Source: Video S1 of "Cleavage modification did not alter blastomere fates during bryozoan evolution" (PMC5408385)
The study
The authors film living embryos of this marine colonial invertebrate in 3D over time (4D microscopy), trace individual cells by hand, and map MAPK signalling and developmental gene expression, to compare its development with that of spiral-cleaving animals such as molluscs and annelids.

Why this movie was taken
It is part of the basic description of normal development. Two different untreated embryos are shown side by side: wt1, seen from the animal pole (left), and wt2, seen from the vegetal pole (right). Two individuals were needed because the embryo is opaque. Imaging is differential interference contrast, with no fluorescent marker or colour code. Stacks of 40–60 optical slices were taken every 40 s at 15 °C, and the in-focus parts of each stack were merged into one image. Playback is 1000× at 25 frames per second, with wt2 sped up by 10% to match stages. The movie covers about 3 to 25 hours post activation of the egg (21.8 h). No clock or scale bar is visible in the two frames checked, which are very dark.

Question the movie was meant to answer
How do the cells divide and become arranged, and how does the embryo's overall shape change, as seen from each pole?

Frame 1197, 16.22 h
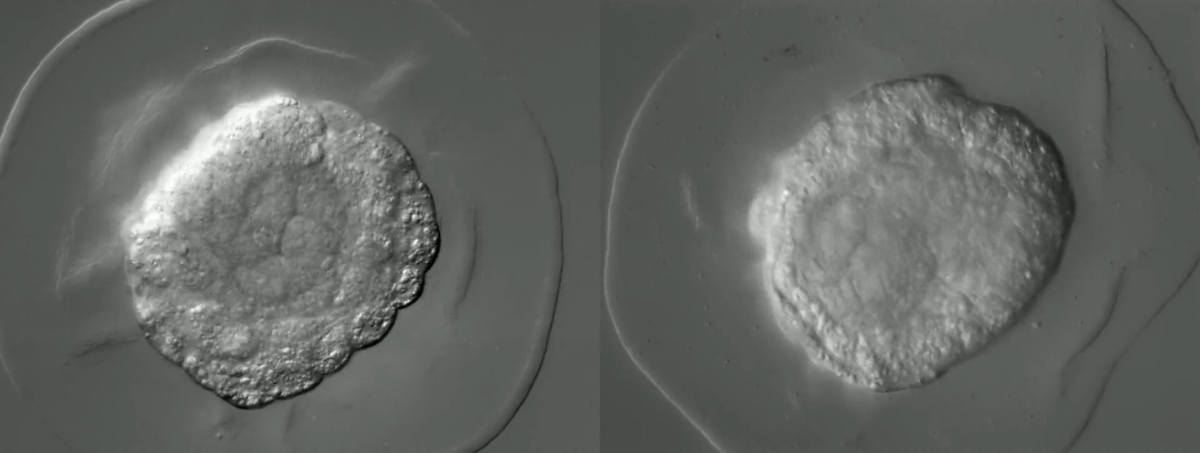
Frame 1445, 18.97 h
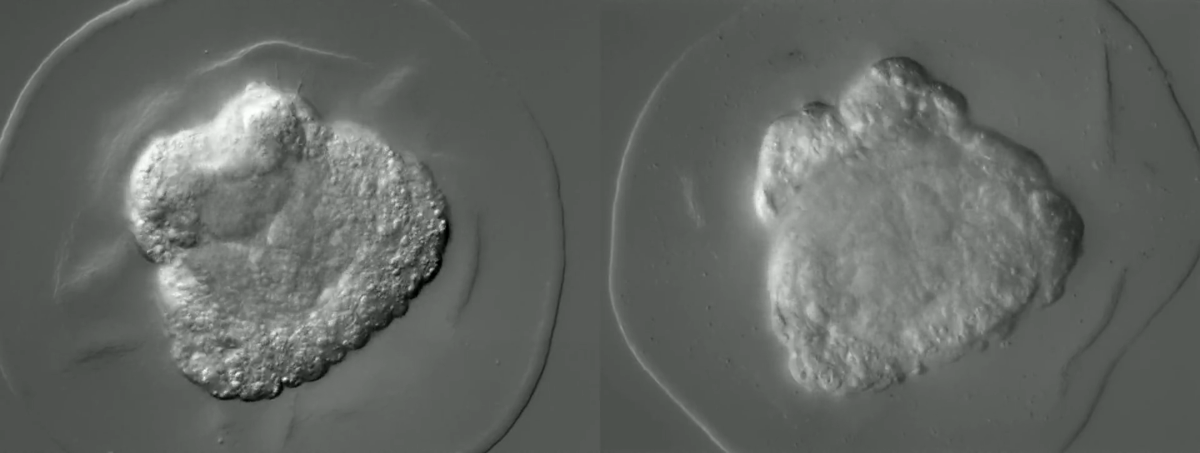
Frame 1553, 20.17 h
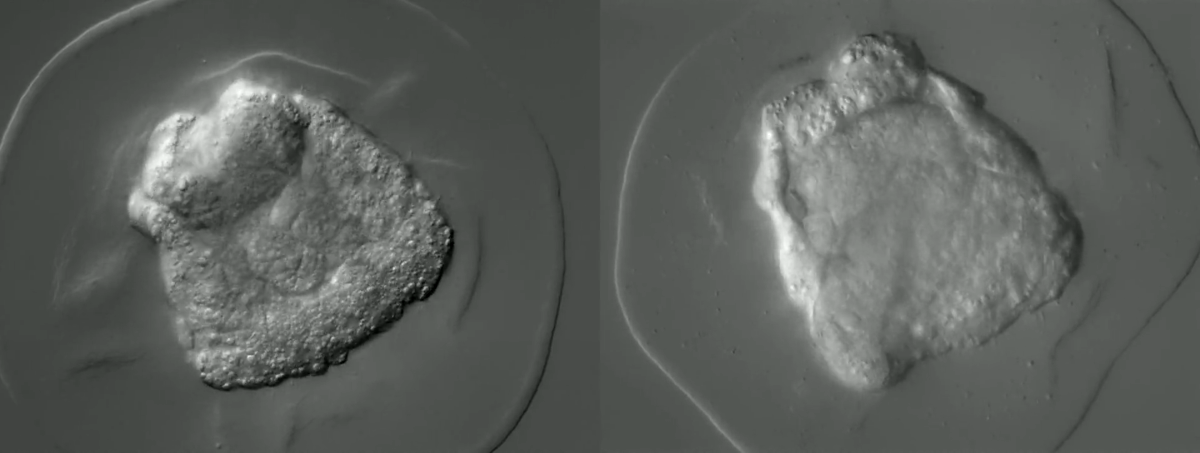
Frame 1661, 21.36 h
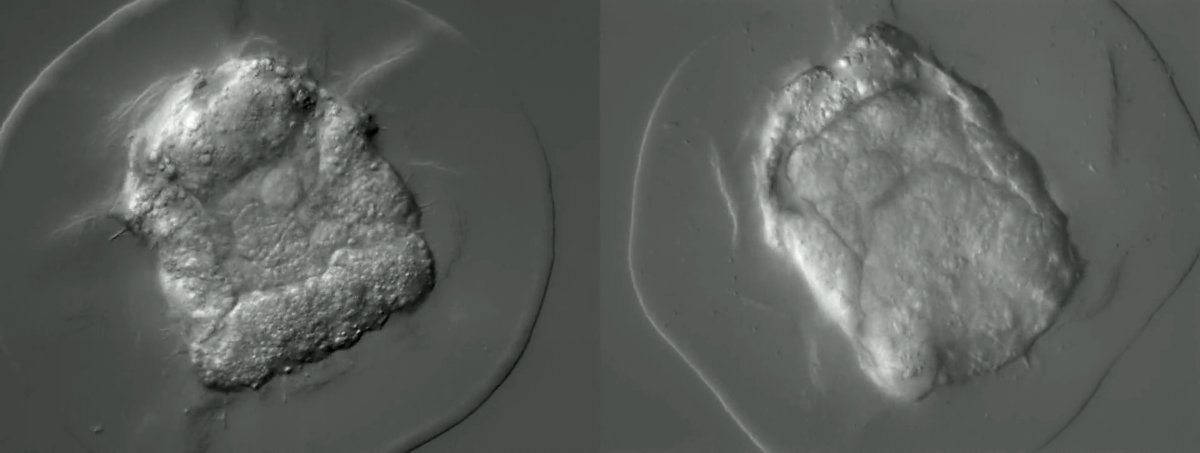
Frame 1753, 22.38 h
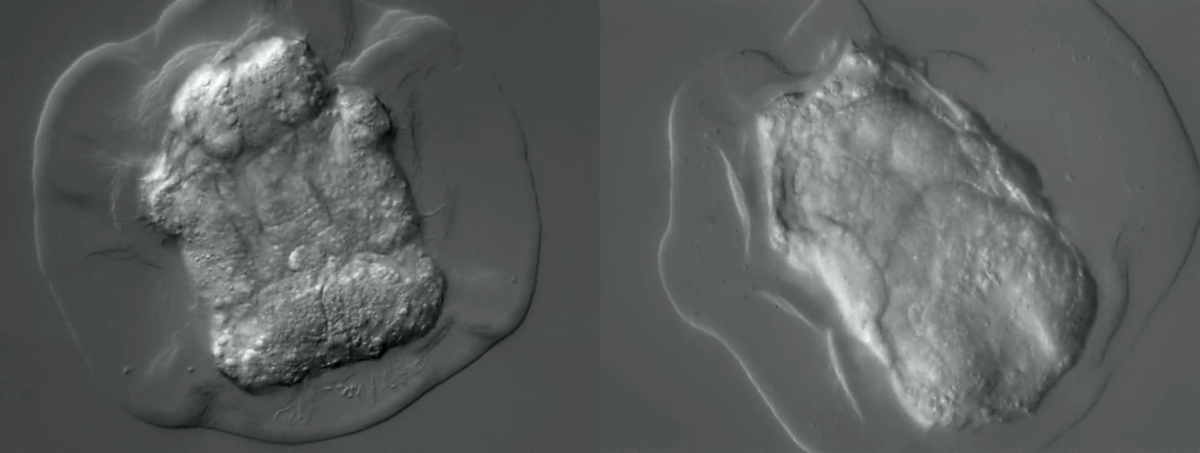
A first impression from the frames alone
One distinctive animal cell appears to keep its identity for about four hours, then vanishes from the surface without visible daughters. Frames: a smooth oval body is sharp at 17.45 and 18.08 h, becomes a narrow wedge at 18.71-20.60 h, and is round at 21.22-21.36 h. It holds nearly the same place beside the field throughout, shifting only slowly. By 21.53 h the notes record that it flattened, with no daughters seen, and it is absent at 21.85 h. The notes treated it only as a late, possibly pre-mitotic cell; the contact sheets suggest the same structure is much older. Inference: a long-lived cell that narrows at the surface, rounds and disappears could be ingressing, for example as a neural or other internal precursor. It could also be a division that is hidden, or a bulge raised by tissue beneath. Identity across gaps of up to about 40 minutes is inferred from position and texture.

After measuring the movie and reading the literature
Disappearing bryozoan cell is probably deeper mesoderm
In one bryozoan embryo a smooth cell-like body stays in one place for about four hours, but the authors' own cell tracks suggest it is a mesoderm cell lying under the thin outer layer, where a migrating muscle precursor later arrives, rather than a surface cell sinking in.

The test that would settle this, depth and cell name from the original z-stacks or lineage file, could not be run. What follows rests on one embryo, wt1.

The body is real. It is an oval from about 17.2 h, a narrow bright wedge from about 18.4 to 21 h, round at 21.3-21.4 h, and lost as an outline by about 21.7-21.9 h. Forward and backward tracks stay a median of 12 px apart for a body some 25-30 px wide, so continuity of the visible structure is plausible; but backward correlation dips to about 0.5 and control patches returned no better than 15-40 px. No surface division was seen. A similar body occurs in 1 of 2 other animal-pole embryos (wt3, by eye), but its ending repeats in neither.

The step from 'structure' to 'surface cell that sinks' is not supported. The movie merges 40-60 optical slices. Video S6 instead follows a mesodermal cell, 4aA1, at its own depth, and there the same body is in sharp focus before its supposed disappearance. It remains one cell through about frame 1688, then flattens beneath the apical lobe.

In the authors' overlay, Video S4, a single B-quadrant marker stays 4-16 px from the body at 15 of 15 sampled times from 17.4 to 21.1 h. 4aA1 is 25-44 px away until 20.8 h and 8.6 px at 21.36 h, when the body is round. The overlay uses two shades per quadrant: in 4 of 4 frames at the 8-cell stage the B pair is one dim and one bright circle. The body's marker is among the brightest blue ones, as 4aA1 is among yellow, and the fate map draws vegetal lineages lighter. I infer a 1B-derived cell, most likely of the 4b stack, which the paper places frontally between corona and apical organ.

Against this: markers are unnamed and projected through depth, the marker sits off-centre after 20 h, and a second, dimmer marker near the early oval could be ectoderm.

I favour (about 60%) a mesodermal cell already inside, joined or replaced in the image by 4aA1 and then flattened. A surface cell lost from the merged focus is the main rival. Ingression remains possible at about 6-7%; it would matter a little, because the authors did not see the ectodermal delamination that Gruhl described. The cause of the rounding and flattening is untested. The likely components, the 4b stack and 4aA1 migration, are already in the paper.

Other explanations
1. Surface ectodermal (1b) cell that stays at the surface, with its outline lost through shape change or choice of focal plane (about 18%). For: a second, dimmer blue marker also lies over the early oval; surface borders come and go in merged images. Against: sharp in 4aA1's slices at the end.
2. Ingression of an ectodermal cell, the first reader's preferred reading (about 7%). For: narrowing, rounding and loss with no daughters seen; the paper says Gruhl described delamination of an anterior ectodermal cell. Against: the body is in focus in a mesoderm-following slice before it 'vanishes'; the nearest marker looks 1B-derived; the authors did not observe such a delamination. Depth at 17-20.7 h was not tested. The timing of Gruhl's event was not checked.
3. Mitotic rounding and division (about 8%). For: brief rounding at 1653-1661; two clumps at about 1705-1713. Against: one triangular cell through about main 1688 in S6; no furrow.
4. Focus-merging or lighting artefact (about 5%). Against: visible in unmerged S6 slices; similar body in wt3.
These overlap: a change from one cell to another at about 21 h is part of the best explanation.

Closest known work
Nearest paper opened: PMC5408385 (the source; passages read). Same embryo and site; it describes the 4b stack and the 4aA1 migration. What is left as new is only the shape history of one outline in one embryo. Gruhl 2010, 'Ultrastructure of mesoderm formation and development in Membranipora membranacea' (Zoomorphology 129:45-60; reference seen in PMC3133996; not found or opened): according to the source paper it describes delamination of an ectodermal cell during gastrulation, so even the ingression reading has a precedent in this species. PMC3133996 (opened at passages): Bugula larval gene expression and tissue fates; no such cell. Four searches showed no closer case.

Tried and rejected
Tracing the marker's ancestry before 16.8 h: two blue circles overlap at 1205-1229, so the mother could not be read. Ring hue as a lineage test: not discriminating, so intensity was used and then calibrated on the 8-cell stage. First S6 registration returned nothing; redone against the main movie, with offsets scattered from about 1335 to 1380 frames. Tracker repeat in wt3: unreliable, minimum r 0.15. Envelope patch as drift control: failed. Control patches for the tracker did not return closely.

